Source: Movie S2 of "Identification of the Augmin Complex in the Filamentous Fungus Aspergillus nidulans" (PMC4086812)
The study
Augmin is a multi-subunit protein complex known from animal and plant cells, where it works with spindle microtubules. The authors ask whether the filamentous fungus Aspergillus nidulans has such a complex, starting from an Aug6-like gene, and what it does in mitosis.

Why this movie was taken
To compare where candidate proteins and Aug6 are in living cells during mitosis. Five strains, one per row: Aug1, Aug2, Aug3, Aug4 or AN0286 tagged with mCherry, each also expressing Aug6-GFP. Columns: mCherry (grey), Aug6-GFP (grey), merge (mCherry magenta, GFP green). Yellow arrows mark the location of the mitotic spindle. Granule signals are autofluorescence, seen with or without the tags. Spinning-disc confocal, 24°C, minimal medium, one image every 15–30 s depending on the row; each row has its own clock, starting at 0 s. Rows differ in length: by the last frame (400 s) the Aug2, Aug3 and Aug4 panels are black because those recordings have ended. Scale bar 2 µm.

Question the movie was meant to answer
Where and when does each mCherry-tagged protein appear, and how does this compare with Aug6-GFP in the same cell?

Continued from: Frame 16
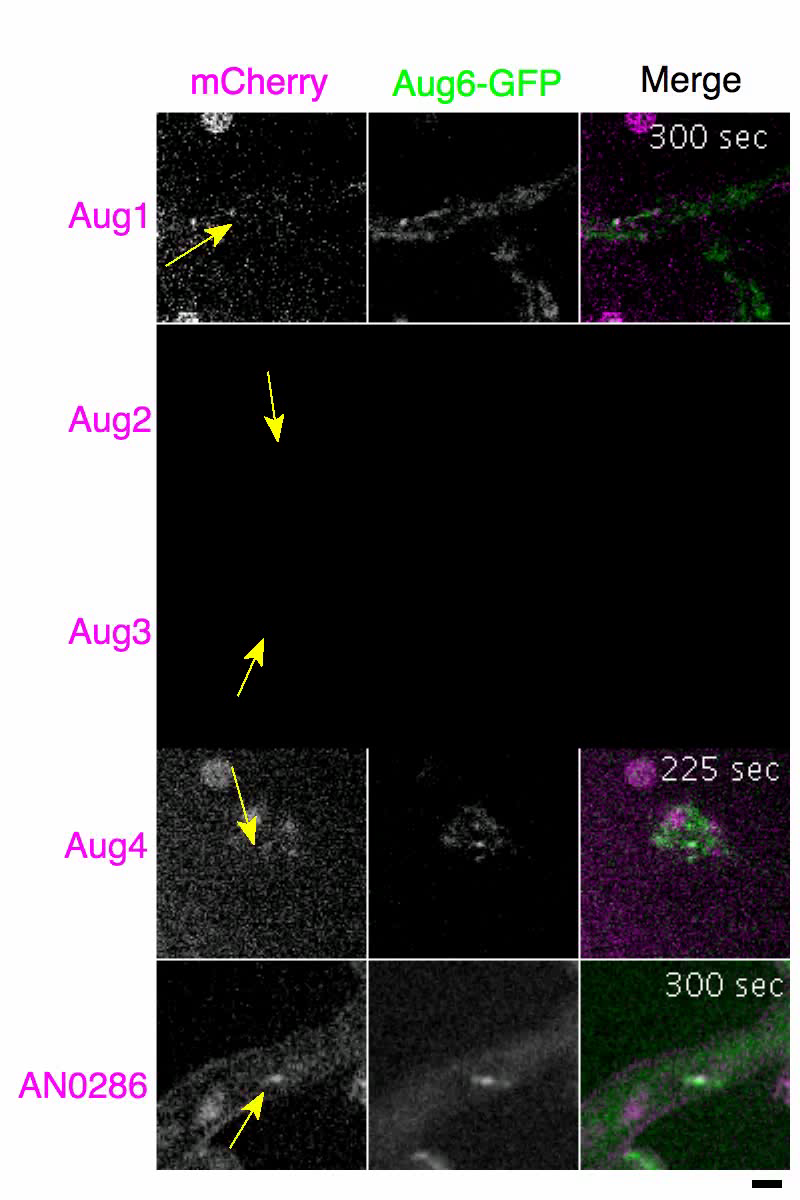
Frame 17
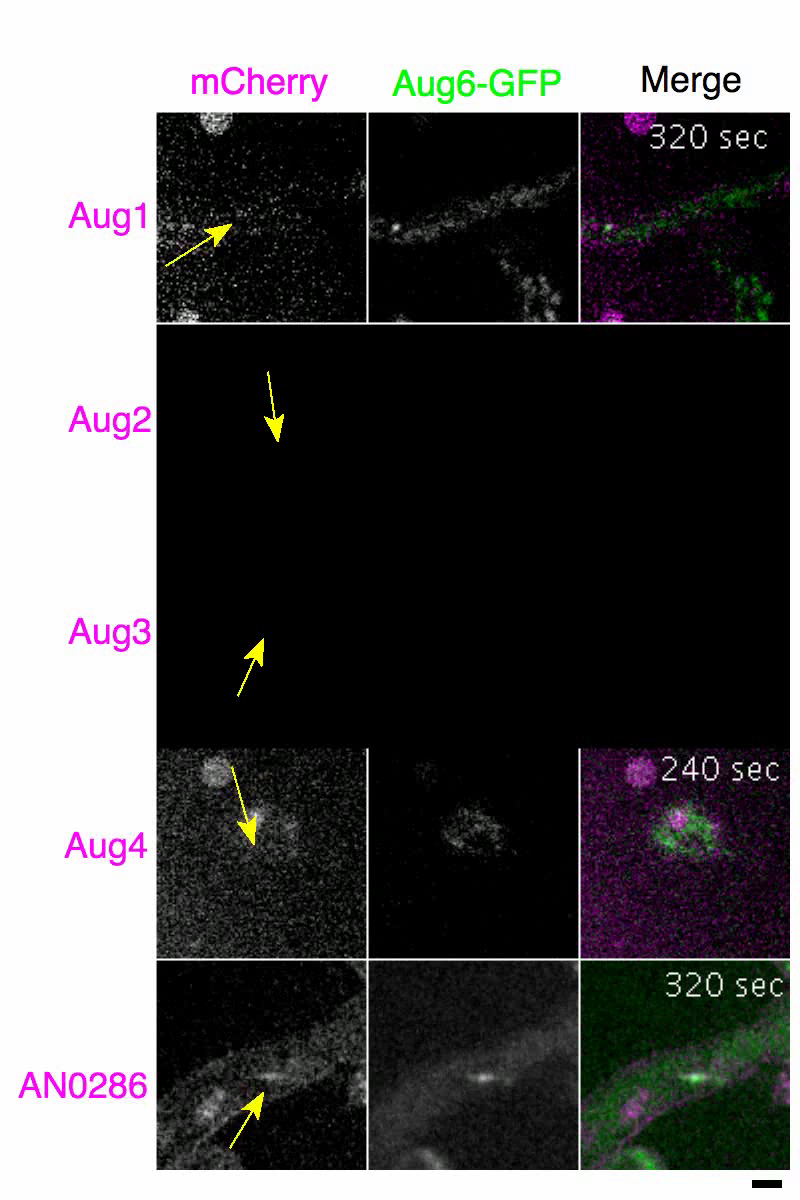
Aug6 stays concentrated near the middle of the AN0286 strain's spindle, so its redistribution there has lasted at least 20 s and was not a one-frame flicker. Its bright centre and faint tails still span about 3 µm, with no clear further elongation. AN0286-mCherry weakens to a thin streak at the same place. Midzone association remains the likely reading, though this streak is too faint to show whether AN0286 leaves before Aug6.

In the Aug4 strain, the last Aug6 bar disappears by 240 s while cytoplasmic Aug6 persists around a darker area, possibly a nucleus or vacuole. This favours release at mitotic exit over bleaching, but loss of focus is still possible. The mCherry patch that remains has no Aug6 focus and is probably autofluorescence.

Aug6's leading focus in the Aug1 strain sharpens and advances about 0.6 µm along the hypha, as if this pole is still being carried outward. Aug1 is barely above noise there, and its partner spot is no longer detectable, so spindle length cannot be measured.

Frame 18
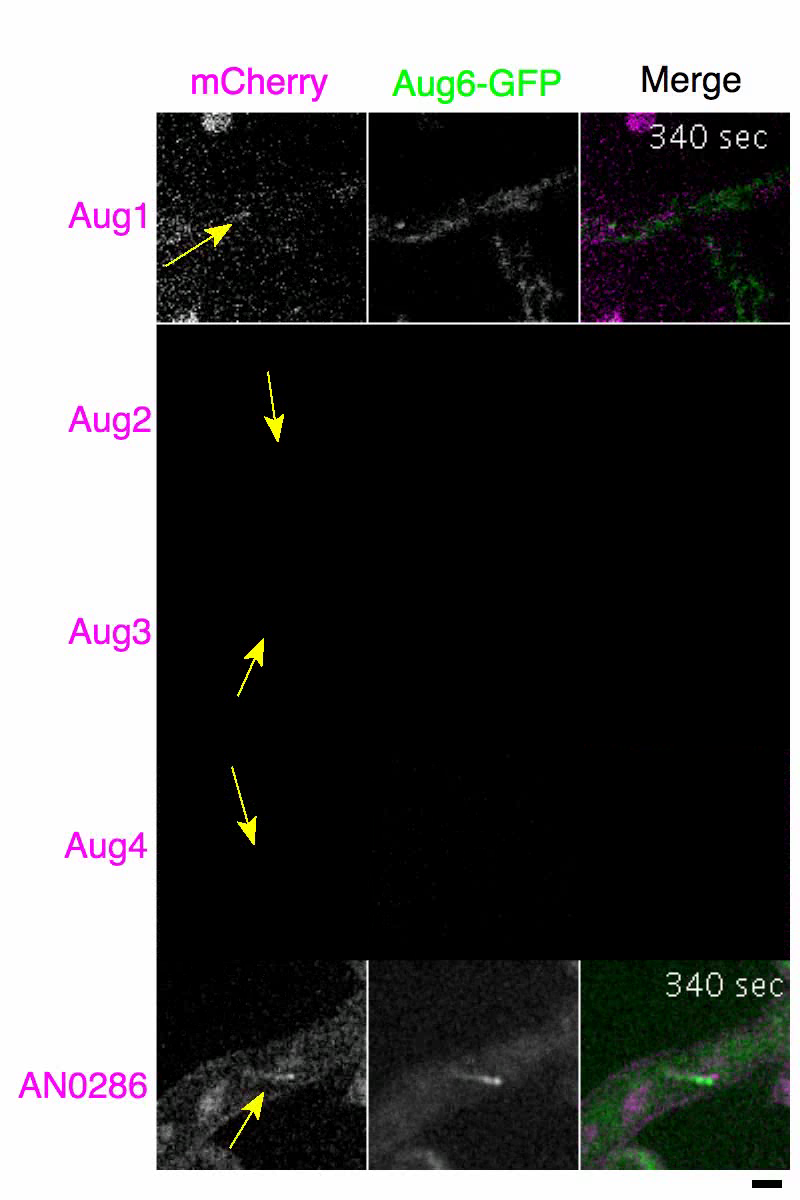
Aug6 and AN0286 are shifting along the AN0286 strain's spindle toward one end instead of staying at its middle. The bright Aug6 centre is replaced by a pair of closely spaced spots, the brighter about 1 µm farther along, at the tip of a thin, fading tail, and the whole structure still spans about 3 µm. AN0286-mCherry persists as a matching streak, brightest near the same tip and slightly beyond Aug6 there, perhaps because the spindle moved between exposures. AN0286 has therefore not left before Aug6. This asymmetry weakens my earlier midzone reading: Aug6 and AN0286 may be enriched near one pole, with the rest of a tilted spindle out of focus, or unevenly distributed along an elongated microtubule bundle.

In the Aug1 strain, the leading Aug6 focus dims by more than a third without advancing but still stands above the cytoplasm, so this pole has kept some Aug6; Aug1 there is close to noise. Partial release or drift from focus would both fit. The Aug4 recording has ended, leaving its apparent release unconfirmed.

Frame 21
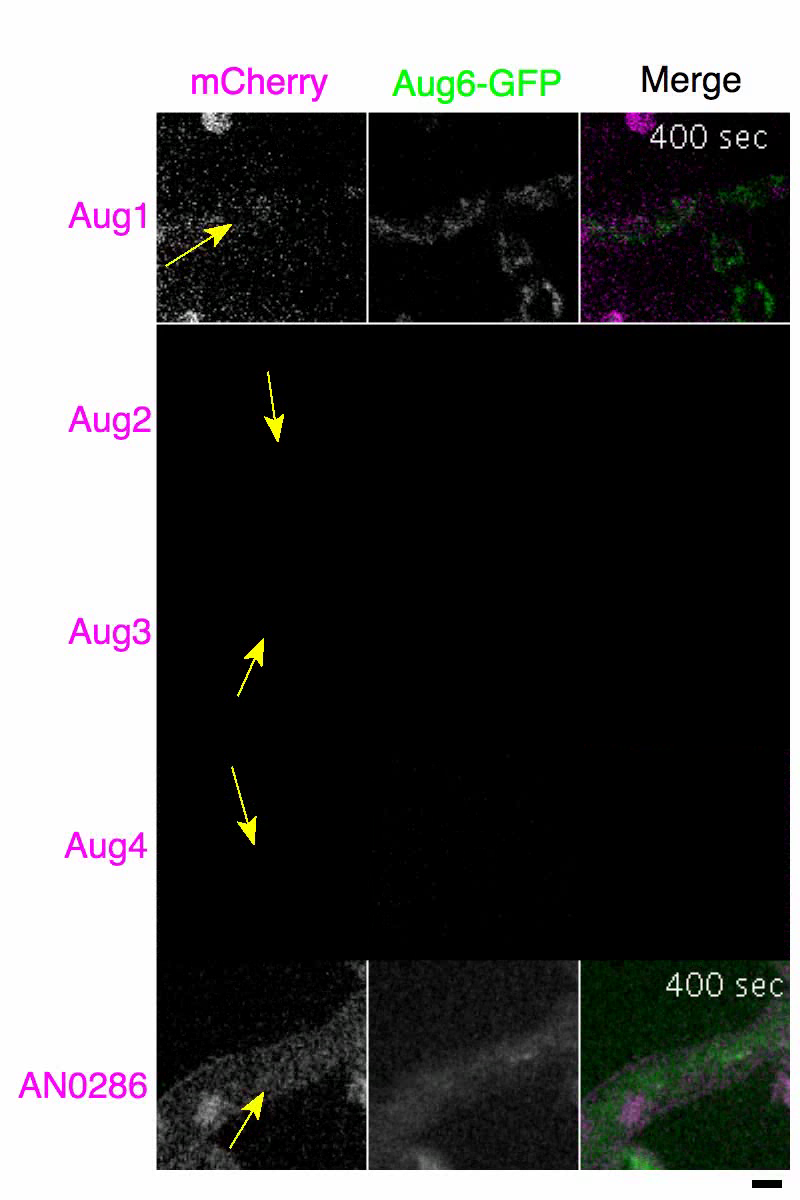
Aug6 and AN0286 leave the AN0286 strain's spindle quickly, probably as late anaphase draws it out and mitosis ends. By 360 s the bright Aug6 streak is reduced to faint traces, and AN0286 leaves at most a weak spot. At 380 s Aug6 reappears as four small spots in a row over about 4.5 µm, longer than any earlier span, and by 400 s only a faint streak remains, slightly beyond the farthest one. This wider spread would fit remnants on an elongated spindle coming apart. Cytoplasmic Aug6 falls by only about a tenth over the whole recording, so bleaching is unlikely, though focus drift could contribute. A weak AN0286 spot may still lie at the brightest Aug6 spot at 380 s, and none is detectable at 400 s, so the movie gives no sign that AN0286 leaves first.

In the Aug1 strain, the dim Aug6 focus advances about 1.2 µm by 360 s, with a possible trace of Aug1 on it, as expected of a pole still moving outward. It is lost by 380 s near the edge of the field, perhaps by moving out of view.

Overall, AN0286 and Aug3 follow Aug6 most clearly; Aug1, Aug2 and Aug4 do so more faintly, but each has been seen at both foci of its pair. This supports a shared complex but does not prove binding.

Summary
Aug6 moves from the cytoplasm to mitotic spindles and back within minutes. At 0 s it is diffuse in four strains, while the Aug4 strain already has one focus. Foci appear by 20 s (AN0286 strain), 30 s (Aug2 and Aug3 strains) and 60 s (Aug1 strain). Four strains then show paired foci that separate slowly: 1.1 to 2.2 µm in the Aug1 strain (80–240 s), 1.1 to 2.3 µm in the Aug2 strain (30–240 s), 1.4 to just under 2 µm in the Aug4 strain (60–195 s) and 0.7 to 1.5 µm in the AN0286 strain (80–260 s). Fainter signal comes and goes between most pairs. The Aug3 strain has a more continuous bar, brightest at its ends, that grows to about 3 µm by 150 s and is gone by 180 s. The AN0286 strain's foci become a streak of almost 3 µm (300–340 s), then faint spots over 4.5 µm at 380 s. Signal is lost by 300 s in the Aug2 strain and 240 s in the Aug4 strain. Cytoplasmic Aug6 persists, so release late in mitosis is likely, although loss of focus cannot be excluded. In a companion recording of the same study, paired Aug6 foci coincide with γ-tubulin at the spindle poles and vanish as rapid pole separation starts, while γ-tubulin stays. In animals and plants augmin promotes microtubule branching; this movie does not test that function.

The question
The movie answers it largely for place and partly for timing. AN0286 matches Aug6 clearly: faintly at the first focus from 20 s, at both foci from 80 to 260 s and in the later streak (280–340 s). Aug3 follows the Aug6 bar from 60 to 150 s. Aug1 marks both foci (best at 100–120 and 200–240 s), Aug2 marks one focus at 30 s and both by 120–240 s, and Aug4 marks both at 75–120 s and mainly the outer one to 195 s. All five therefore appear at the spindle while Aug6 is there, but exact arrival and departure order is unresolved for the weak signals. Each row shows one main spindle, without tubulin or pole markers, and co-localization does not prove binding.

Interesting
First, Aug6 is almost absent from the future spindle site in the Aug1 and Aug2 strains at 0 s. In the Aug1 strain signal rises there at 40–60 s as the focus forms, as if Aug6 entered a nucleus whose pores had opened. In the Aug2 strain the dark area beside the spindle stays dark through most of the recording, which nuclear exclusion before mitosis alone does not explain; a vacuole or dense chromatin might. Confidence is low; a nuclear marker and a pore reporter would test it.

Second, Aug6 concentrates at paired foci while the bridge varies. A stable pole pool may coexist with a rapidly exchanging microtubule pool. I am fairly sure that the foci are poles, given the γ-tubulin recording, but less sure of exchange, because tilt could mimic it. Tubulin and pole markers in the same cell, z-stacks and photobleaching would test this.

Third, Aug6 and AN0286 change from two foci to one uneven streak at 280–340 s, just before their loss, and the Aug1 strain briefly shows a thin Aug6 line at 300 s. Augmin may leave the poles and spread along elongating microtubules, or one pole may leave focus. Confidence is low, from two cells. Three-dimensional imaging with tubulin, pole and chromosome markers in many cells would separate these.

